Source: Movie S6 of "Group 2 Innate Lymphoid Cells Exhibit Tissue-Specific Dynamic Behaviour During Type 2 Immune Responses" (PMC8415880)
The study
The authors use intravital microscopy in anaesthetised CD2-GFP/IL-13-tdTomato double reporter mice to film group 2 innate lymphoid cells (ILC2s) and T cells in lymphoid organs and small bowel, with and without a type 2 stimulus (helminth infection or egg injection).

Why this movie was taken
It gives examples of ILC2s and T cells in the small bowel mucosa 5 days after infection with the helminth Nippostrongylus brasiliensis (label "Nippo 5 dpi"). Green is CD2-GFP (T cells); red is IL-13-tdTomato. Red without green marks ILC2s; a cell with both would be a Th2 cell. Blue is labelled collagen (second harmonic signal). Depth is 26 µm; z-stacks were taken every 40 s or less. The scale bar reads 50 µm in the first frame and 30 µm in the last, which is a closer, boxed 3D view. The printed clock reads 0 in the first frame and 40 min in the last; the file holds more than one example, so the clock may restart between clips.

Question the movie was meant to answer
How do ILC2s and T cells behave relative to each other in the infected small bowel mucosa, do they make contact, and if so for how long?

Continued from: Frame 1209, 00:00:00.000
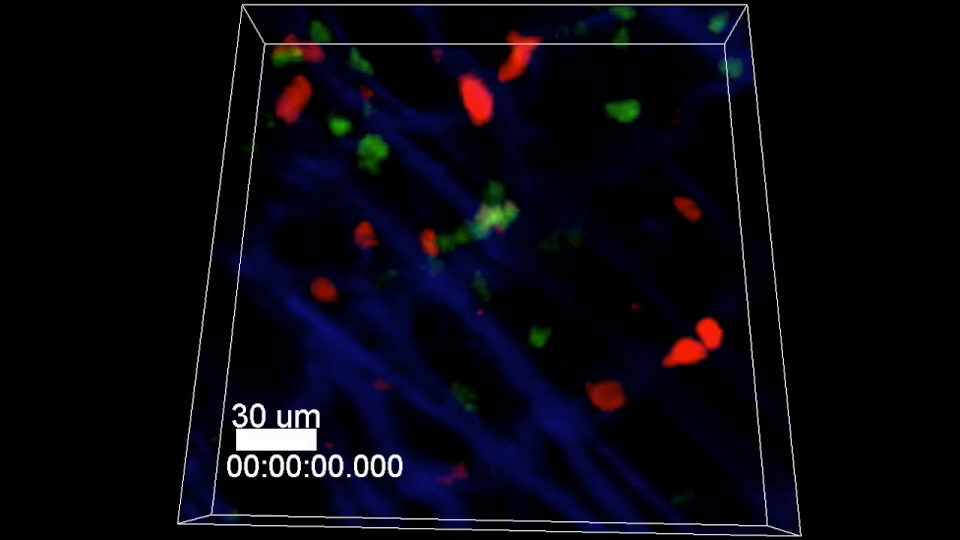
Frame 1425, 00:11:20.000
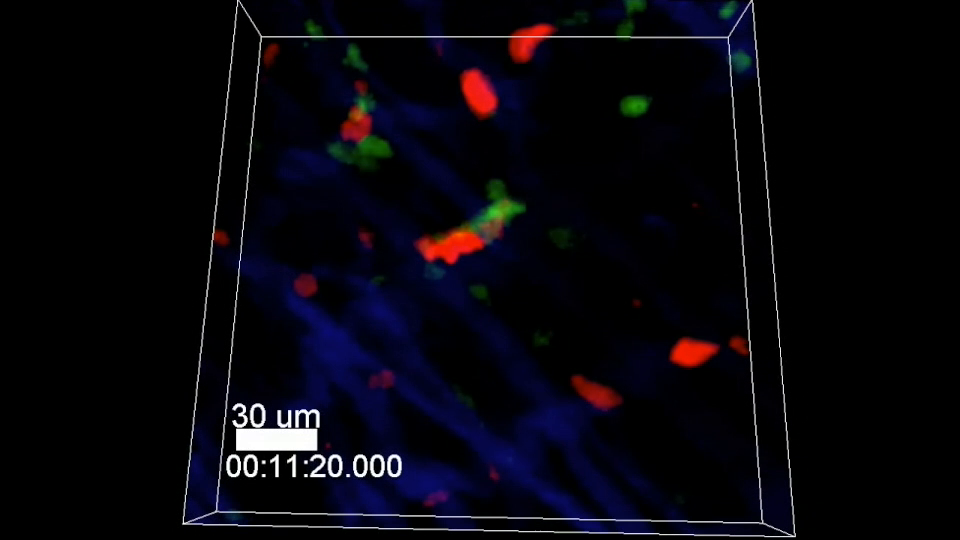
The mucosa now shows motile ILC2s running into T cells, whereas the first pair was already joined when filming began. From about 1:20 a second IL-13-positive body joins the small ILC2 at the end of the T-cell strand. Between 9 and 11 minutes the combined signal stretches to about 25 µm along the strand and reaches the bright T-cell mass, the contact the authors mark. At the mass's other end, dimmer IL-13 signal forms a thin process at about 2:40, gathers into a rounded body against the mass by 6 to 7 minutes, then overlaps it by 9 to 10. At least part of the mixed signal therefore probably belongs to a separate cell lying on or under the T cells, which weakens but does not exclude the Th2 reading.

Elsewhere, an ILC2 touches a small T cell at about 3 to 4 minutes and stays a few micrometres away. It then crawls about 15 µm between 6 and 8 minutes, along that cell and on to a larger T cell, and is still among T cells at 11 minutes. The two adjoining ILC2s separate as one moves off or leaves the imaged depth. Collagen and a large neighbouring ILC2 barely shift, so whole-tissue drift is unlikely to explain these meetings. The clock then holds at 11 minutes, so persistence is untested.

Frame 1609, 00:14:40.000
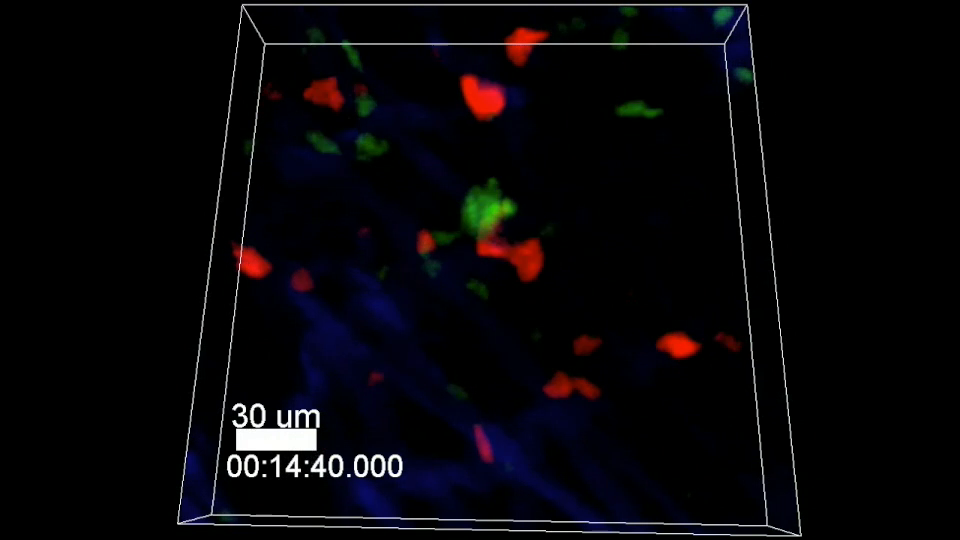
The bright ILC2 crawls past the T cells, a far more mobile contact than the first pair's. While the clock is held, tilting keeps the IL-13 signal alongside the T cells. Over the next 3 min 20 s its front advances about 20 µm, roughly 6 µm/min, curving beneath the T cells by 12:40. Its rear follows and by 13:20 pulls free of the small ILC2, which stays at the far end of the strand beside a dim T cell. The elongated signal was therefore probably two cells, one crawling and one parked. By 14:40 the crawling cell reaches the T cells through a narrow trailing arm. As it passes, the CD2-GFP strand gathers into a rounded mass about 18 µm across, perhaps several T cells bunching up. Collagen signal roughly halves meanwhile without sliding sideways, so a shift in depth may alter the mass's apparent size, but it would not produce the ILC2's steady sideways path.

The ILC2 that had lodged among T cells pulls free by 13:20, after about six minutes of contact, and is about 17 µm away by 14:40 while those T cells remain. ILC2s thus seem to make both passing and sustained contacts.

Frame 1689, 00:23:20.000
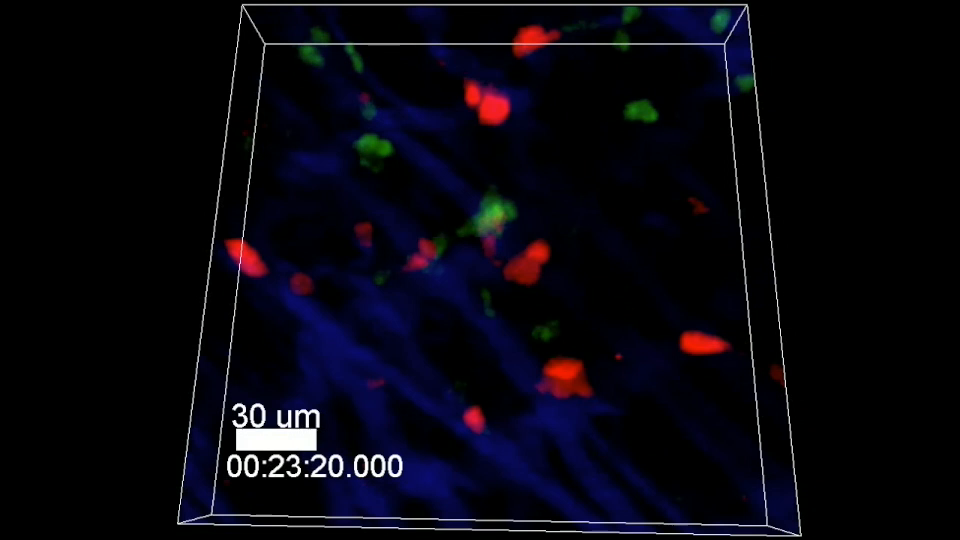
The bright ILC2 lets go of the T cells, so this contact is transient, unlike the 49-minute pairing in the first example. At 16 minutes it still reaches them through a short arm; by 17 minutes it draws the arm into its body, and from about 18:40 a gap separates them. Its body then ends up about 9 µm farther off by 20 minutes while collagen holds position, so release combines retraction of a process with crawling away. The marked contact therefore lasted roughly 7 to 8 minutes. A faint IL-13 signal remains beneath the T cells and lengthens from about 22 minutes, perhaps a left-behind process or a second, dimmer ILC2, so some contact may persist.

The T-cell mass shrinks and extends toward the small ILC2 by 17 to 19 minutes, probably as one T cell shifts or stretches between them. By 22:40 to 23:20 another IL-13-positive body comes up to that small ILC2 from the collagen side. Elsewhere, two ILC2s close a gap and stay together from about 18:40, showing that ILC2s also meet one another. An ILC2 elongated along collagen rounds up after 20 minutes, while collagen stays in place, so these are cell shape changes rather than bulk tissue movement.

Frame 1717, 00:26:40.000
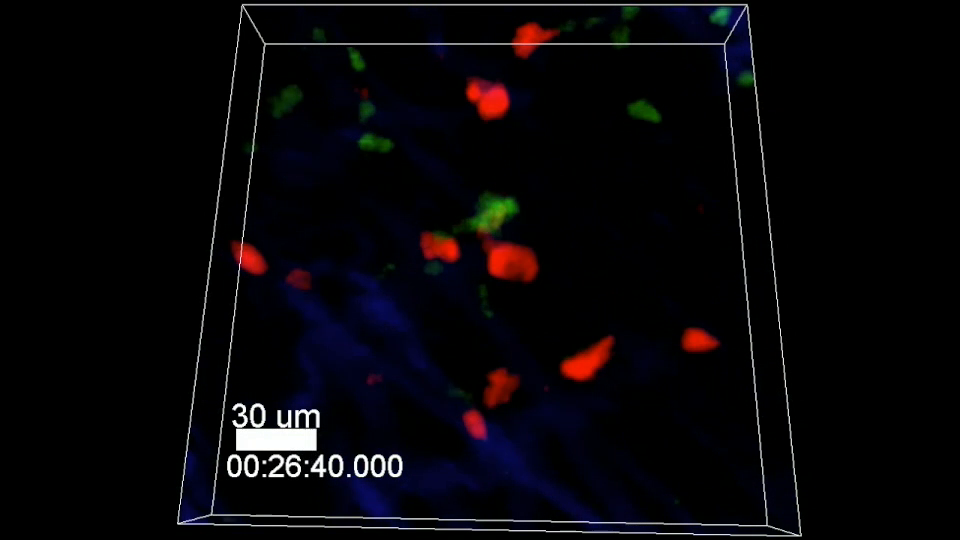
The bright ILC2 returns to the T-cell group, so its earlier release was a pause of about five minutes rather than the end of the encounter. By 24:00 it broadens and its edge reaches the faint IL-13 signal beneath the T cells, then it becomes compact but stays joined there through 26:40. That faint signal may be its own process or a dimmer ILC2 in between, so direct contact with a T cell is unproven. Repeated touching could let signals accumulate without one stable junction.

The small ILC2 grows by 24:00 because the IL-13-positive body beside it merges with it, so this is probably now two ILC2s, linked to the T cells by a thin CD2-GFP extension. Collagen dims across the tissue only at 25:20, so the depth shift then may alter later brightness but did not cause this joining or the bright ILC2's return.

Elsewhere, two adjoining ILC2s appear to part: the brighter elongates and moves about 10 µm away, probably crawling. A dimmer body on the other side could be its former partner or another ILC2 entering the imaged depth.

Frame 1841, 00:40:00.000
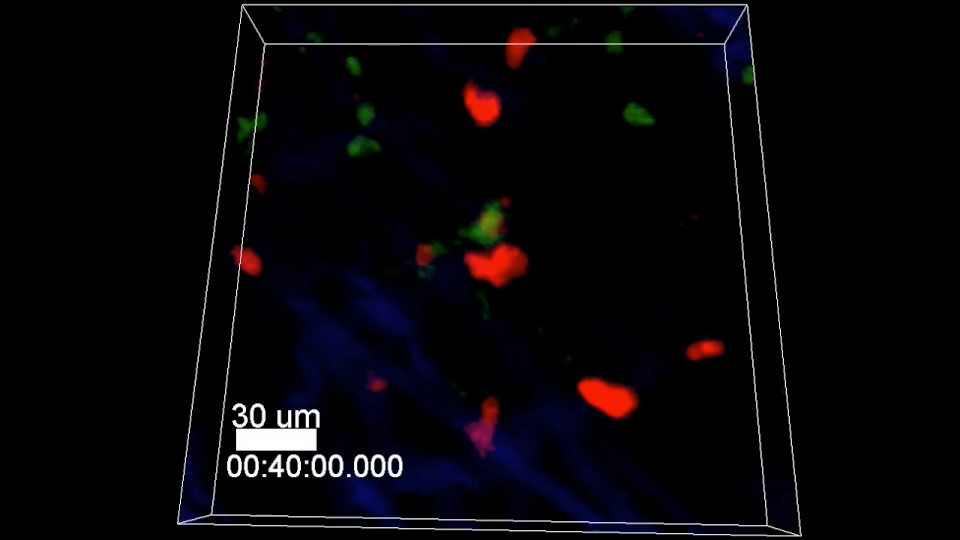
The ILC2 near the T-cell group gains an ILC2 partner while its own link to the T cells comes and goes. The faint IL-13 bridge is lost by 28:40, leaving a gap of a few micrometres; a bridge reappears from about 36:40 to 39:20 and is unclear again at 40:00. The ILC2 thus stays close for about 16 minutes, but repeated touching is likelier than one fixed junction.

By 31:20 a body separates from the enlarged small ILC2 and crawls about 10 µm in under three minutes. It meets the bright ILC2 by 34:00, merges with it by 36:00, and remains a lobe through 40:00. Its continuous path makes entry from another depth unlikely, and a small ILC2 stays behind. Dim IL-13 signal in the T-cell mass brightens at the far edge at 30:00, sticks out as a thin process at 31:20 to 32:40, then detaches and fades. Part of that signal is therefore probably a motile IL-13-positive cell or process; the rest still overlaps the T cells, so a Th2 cell is not excluded.

Elsewhere, the solitary bright ILC2 contracts, rounds up by 38:00, then elongates along a new axis, shifting about 15 µm overall without touching a T cell. Collagen and most T cells hold position, so ILC2 motility varies from cell to cell. Contact with T cells therefore ranges from none to intermittent to sustained.

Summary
Five days after infection, the small bowel mucosa holds many IL-13-expressing ILC2s among T cells along collagen. In other work, tuft-cell IL-25 triggers ILC2 IL-13, which expands goblet and tuft cells (PMC11405396); MHC class II on ILC2s and T-cell IL-2 form a dialogue that speeds worm expulsion (PMC4148706), and ILC2 OX40L co-stimulates T cells in lung and fat (PMC6015114).

In the first example, a bright T cell and the end ILC2 of a chain are already joined at 0 min and remain so through 49:20. The ILC2 extends and withdraws a process at about 10–22 min, then elongates and spreads along the T cell by 49 min.

In the second, which restarts the clock in the same tissue, an ILC2 joins a small ILC2 by a T-cell strand, stretches along the strand at 9–11 min, crawls past the T cells at about 6 µm/min, and separates by 18:40. It returns by 24:00 and stays close through 40:00, linked only intermittently. Another ILC2 splits from the small one at 31:20 and joins it by 36:00. Nearby, one ILC2 touches T cells for about six minutes and leaves. Collagen holds its lateral position, though depth shifts at times.

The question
The movie answers partly. ILC2s and T cells come into apparent contact, for durations that vary. The first pair stays joined from 0 through 30:00 to 49:20, a minimum because neither start nor end is seen. Its narrow reporter overlap persists as the volume turns at 0 and 49:20, favouring two apposed cells over one Th2 cell. The second group's marked contact lasts roughly 7–8 min, followed by renewed association from 24:00 to 40:00 with links at about 24–28 and 37–39 min, though a faint intermediate signal leaves direct touch uncertain. Many ILC2s contact no T cell. Blur could hide small gaps, and chosen examples cannot give typical durations. No uninfected small bowel is shown, so an effect of infection cannot be judged here, and no signalling is measured.

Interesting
1. The first ILC2 reshapes repeatedly while its T-cell border holds. This could mean a stable adhesive junction alongside an active cytoskeleton. I am fairly confident of the reshaping, less so of adhesion, because a neighbouring T cell makes the same small shift as the pair. Blocking integrins such as LFA-1, or imaging F-actin and calcium, would test it.

2. In the second example, twice an ILC2 joins the small ILC2 beside the T-cell strand and later one crawls on from it, first past the T cells and then to the other ILC2. They could follow a shared path or local cue, or meet by chance. Confidence is good for the movements and low for a cue. Multicolour fate mapping, and comparison with randomised tracks, would separate these.

3. Dim IL-13 signal within the second T-cell group is partly mobile: it rounds up at the group's far edge by 6–7 min and leaves there as a thin process at 31–33 min. This favours a dim ILC2 or a process lying on the T cells, but signal still overlaps them at 40:00, so a Th2 cell remains possible. Confidence is moderate for the mobile part and low for the rest. Higher-resolution imaging with a membrane label, or sorting CD2-GFP/tdTomato double-positive cells for TCR and lineage markers, would help.

